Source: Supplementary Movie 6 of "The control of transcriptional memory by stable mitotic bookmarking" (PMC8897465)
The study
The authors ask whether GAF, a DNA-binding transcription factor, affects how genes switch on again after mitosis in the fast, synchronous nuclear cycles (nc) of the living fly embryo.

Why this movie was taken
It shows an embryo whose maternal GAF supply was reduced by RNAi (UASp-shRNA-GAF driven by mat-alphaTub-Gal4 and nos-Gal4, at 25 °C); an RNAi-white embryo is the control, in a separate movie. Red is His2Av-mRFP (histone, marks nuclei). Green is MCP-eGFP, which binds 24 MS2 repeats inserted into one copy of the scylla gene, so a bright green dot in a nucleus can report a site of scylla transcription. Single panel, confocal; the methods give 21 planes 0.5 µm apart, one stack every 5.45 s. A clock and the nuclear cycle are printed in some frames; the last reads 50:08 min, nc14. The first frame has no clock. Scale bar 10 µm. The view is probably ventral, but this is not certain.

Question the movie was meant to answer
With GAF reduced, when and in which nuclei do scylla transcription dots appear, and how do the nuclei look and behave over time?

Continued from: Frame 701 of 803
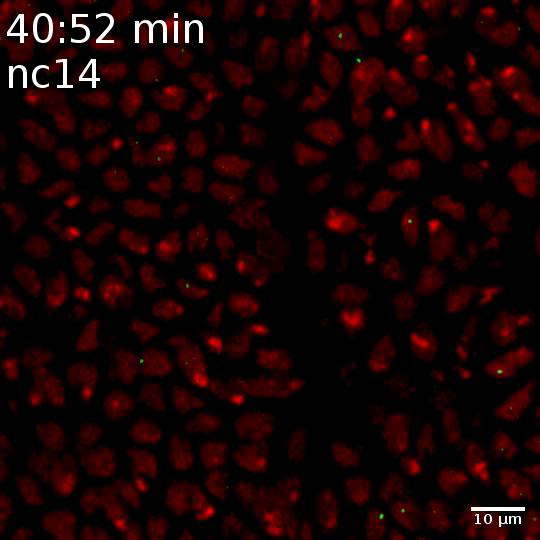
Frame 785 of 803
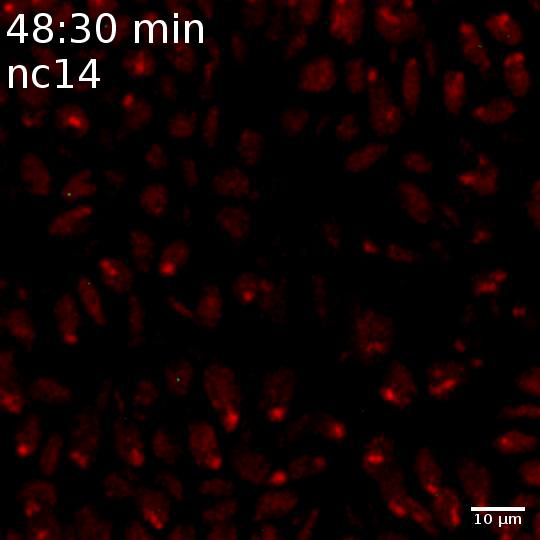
The surface layer is stretching apart as many nuclei leave the imaged depth, probably sinking or tilting out as cells form. On the first-dividing side, a second gap opens from about 43:25 and reaches roughly 10 µm by 48:30, running into the older cleft. Nuclei on its scale-bar side travel about 8 to 10 µm toward the field edge, but the row directly opposite follows them by about 6 µm, so movement accounts for only a few micrometres of the gap and lost depth for much of the rest. Farther back, nuclei toward the clock-label edge and across the cleft from them move the other way by about 3 to 6 µm.

Many nuclei stretch, and on the scale-bar side of the gap their dense His2Av patches mostly point toward the nearby field edge. If these mark apical ends, neighbouring nuclei share a tilt away from the new gap. In the RNAi-white control embryo, which forms a furrow at about this age, dense ends on both sides face the furrow, so the opposite tilt here weakens the ventral-furrow reading; distorted cellularisation, surface curvature or other tissue flow remains possible. Oversized nuclei persist, so segregation damage has outlasted the cycle.

Bright scylla spots dwindle from roughly ten to one or two weak ones. Transcription probably falls further, but sinking nuclei and bleaching could hide sites.

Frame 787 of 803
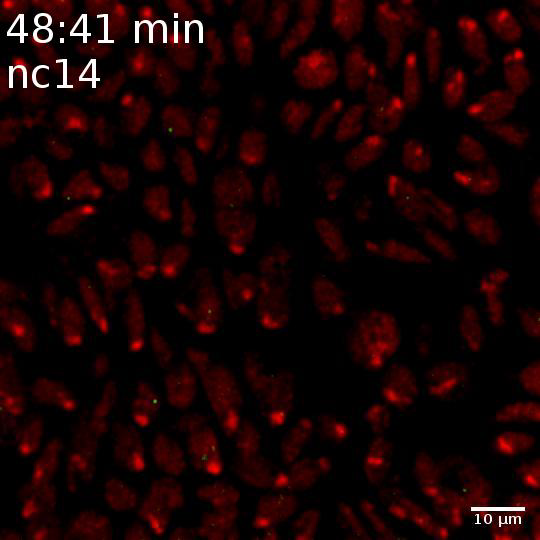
The cells probably did not change state in these 11 s. The imaged depth appears to have shifted, revealing nuclei that earlier seemed lost. Nuclei hold nearly the same positions, yet many abruptly gain a longer body or a dense His2Av end, and dim ones reappear along the old cleft. Those nuclei were therefore largely out of the imaged layer rather than dead, although parts of the gaps remain empty.

Between the new gap and the nearby field edge, most dense ends point toward that edge; across the cleft from the first-dividing nuclei, nearly all point the opposite way. Elsewhere, including near the clock label and the scale bar, directions are mixed. If these are apical ends, as suspected, nuclei in two regions splay outward, as the egg's convex surface or an outward tissue flow would produce, but the pattern is not field-wide. Dense ends facing away from the gap still argue against a normal furrow.

Scylla transcription may be less extinct than I suggested: several MCP-eGFP spots appear, two of them bright, and one weak spot persists. Restored depth would explain this better than sudden simultaneous activation, though a single time point cannot show it. The oversized nuclei, now showing broader outlines, remain intact.

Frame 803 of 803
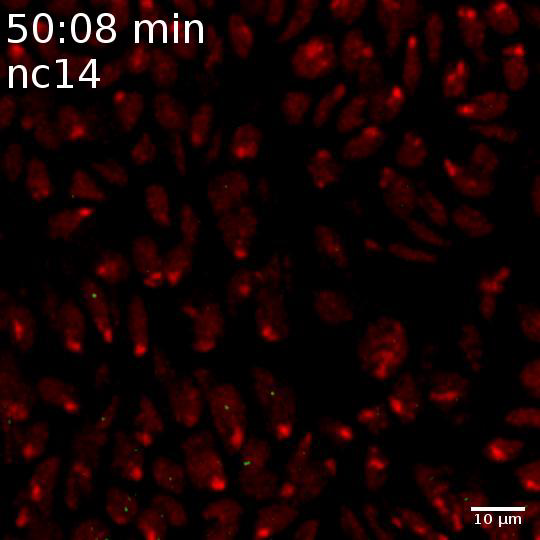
A few nuclei still transcribe scylla at the end of this recording, so shutdown late in nc14 is incomplete. In the crowded region near the field edge, one narrow nucleus's faint MCP-eGFP spot brightens by about 49:02 and stays to the end. A broader nucleus across the second gap gains a spot that strengthens from 49:13 to 49:57, then weakens slightly, and a third appears by 49:57. Such staggered behaviour suits sporadic bursting, with initiation probably rare but not abolished. Of the two bright spots at 48:41, one vanished within 11 s and did not return, so it was probably noise; the other dimmed but came back in the same nucleus at 49:02 to 49:13, as an intermittent transcription site would.

The surface layer continues to stretch slowly. Nuclei on the scale-bar side of the second gap move another 2 to 3 µm toward the field edge, and those directly opposite follow by about 1 µm, so the gap widens by only 1 to 2 µm. The oversized nuclei persist with patchy His2Av, and no nucleus visibly enters mitosis. Reduced GAF thus leaves scylla capable of transcription, even late in nc14.

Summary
In the syncytial embryo, nuclei share cytoplasm and divide nearly together; scylla must restart after each mitosis. Nuclei left nc12 mitosis and rebuilt interphase nuclei, though some sister chromatin stayed joined. In nc13, scylla spots were rare until about 09:43, then reached a quarter to a third of nuclei by 14:26. Chromatin condensed from about 15:42 and spots faded, the last by about 19:09. Anaphase swept the field from about 19:09 to early nc14, trailed by decondensation and a cytoplasmic flow of up to about 20 µm that reversed at about 02:32 to 02:43. In nc14, roughly a dozen spots were present by 05:59. They increased to perhaps one nucleus in six or seven by 13:37, peaked near 16:50, then declined to almost none by about 24 min, with sporadic activity to 50:08. Dense His2Av patches formed from about 19:48, probably chromocentres. Later, nuclei elongated and gaps widened, probably through cellularisation, tissue movement and altered depth. Oversized nuclei persisted, consistent with lasting segregation errors.

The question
Mostly answered for this embryo. With GAF reduced, scylla still switches on in scattered nuclei, late in nc13 (frames 129 to 169), goes silent through mitosis (frames 231 to 269), and restarts in a minority by 05:59 of nc14. Set beside the RNAi-white control movie, the nc13 rise comes about 5 min later (ten lasting spots at about 11 rather than 6 min). In nc14 the first spots appear at a similar time, but numbers peak near 17 min instead of levelling off by about 7 min, and fewer nuclei fire. The decline also comes later, by about 24 rather than 18 to 20 min. Spots become rarer first on the first-dividing side of the sparse band (frame 503), then across the field (frame 597), but about half a dozen remain at frame 803. Nuclei divide in a wave, and many are misshapen, joined or oversized, unlike the regular control. This fits slower reactivation with less GAF, but it is one embryo of each kind under different display settings. Without lineage tracking it cannot show altered memory; faint specks and depth changes make weak spots uncertain.

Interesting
First, nuclei flow toward the first-dividing region during mitotic exit, then spring back 8 to 10 µm by 04:21. The push is graded but the return nearly uniform. The control embryo does the same, and collective movements after anaphase are known [PMC3813724], so GAF loss is not the cause. An elastic, actomyosin-loaded cortex is a moderate-confidence guess; imaging myosin and inhibiting Rho kinase would test it.

Second, an oversized nc13 nucleus divides late into two large daughters (20:15 to 20:37), and a joined nc14 clump carries a scylla spot from 34:41 to 37:36. Excess or unsegregated DNA may therefore permit transcription and, in some cases, division. Bridges and disordered nuclei are reported without maternal GAF [PMC8079149]. I am fairly confident about persistence, less about ploidy. DNA quantification, chromosome-specific FISH and spindle imaging, compared with RNAi-white embryos, would test ploidy and whether GAF loss causes it.

Third, scylla falls nearly silent on the first-dividing side of the band by 22:53 while nuclei across it keep firing. Late-dividing nuclei on the silent side fade just as early, so division order is not the reason; patterned repression is plausible, at low to moderate confidence. Registering embryo axes, repeating in controls and combining scylla single-molecule FISH with patterning-factor staining would test it.

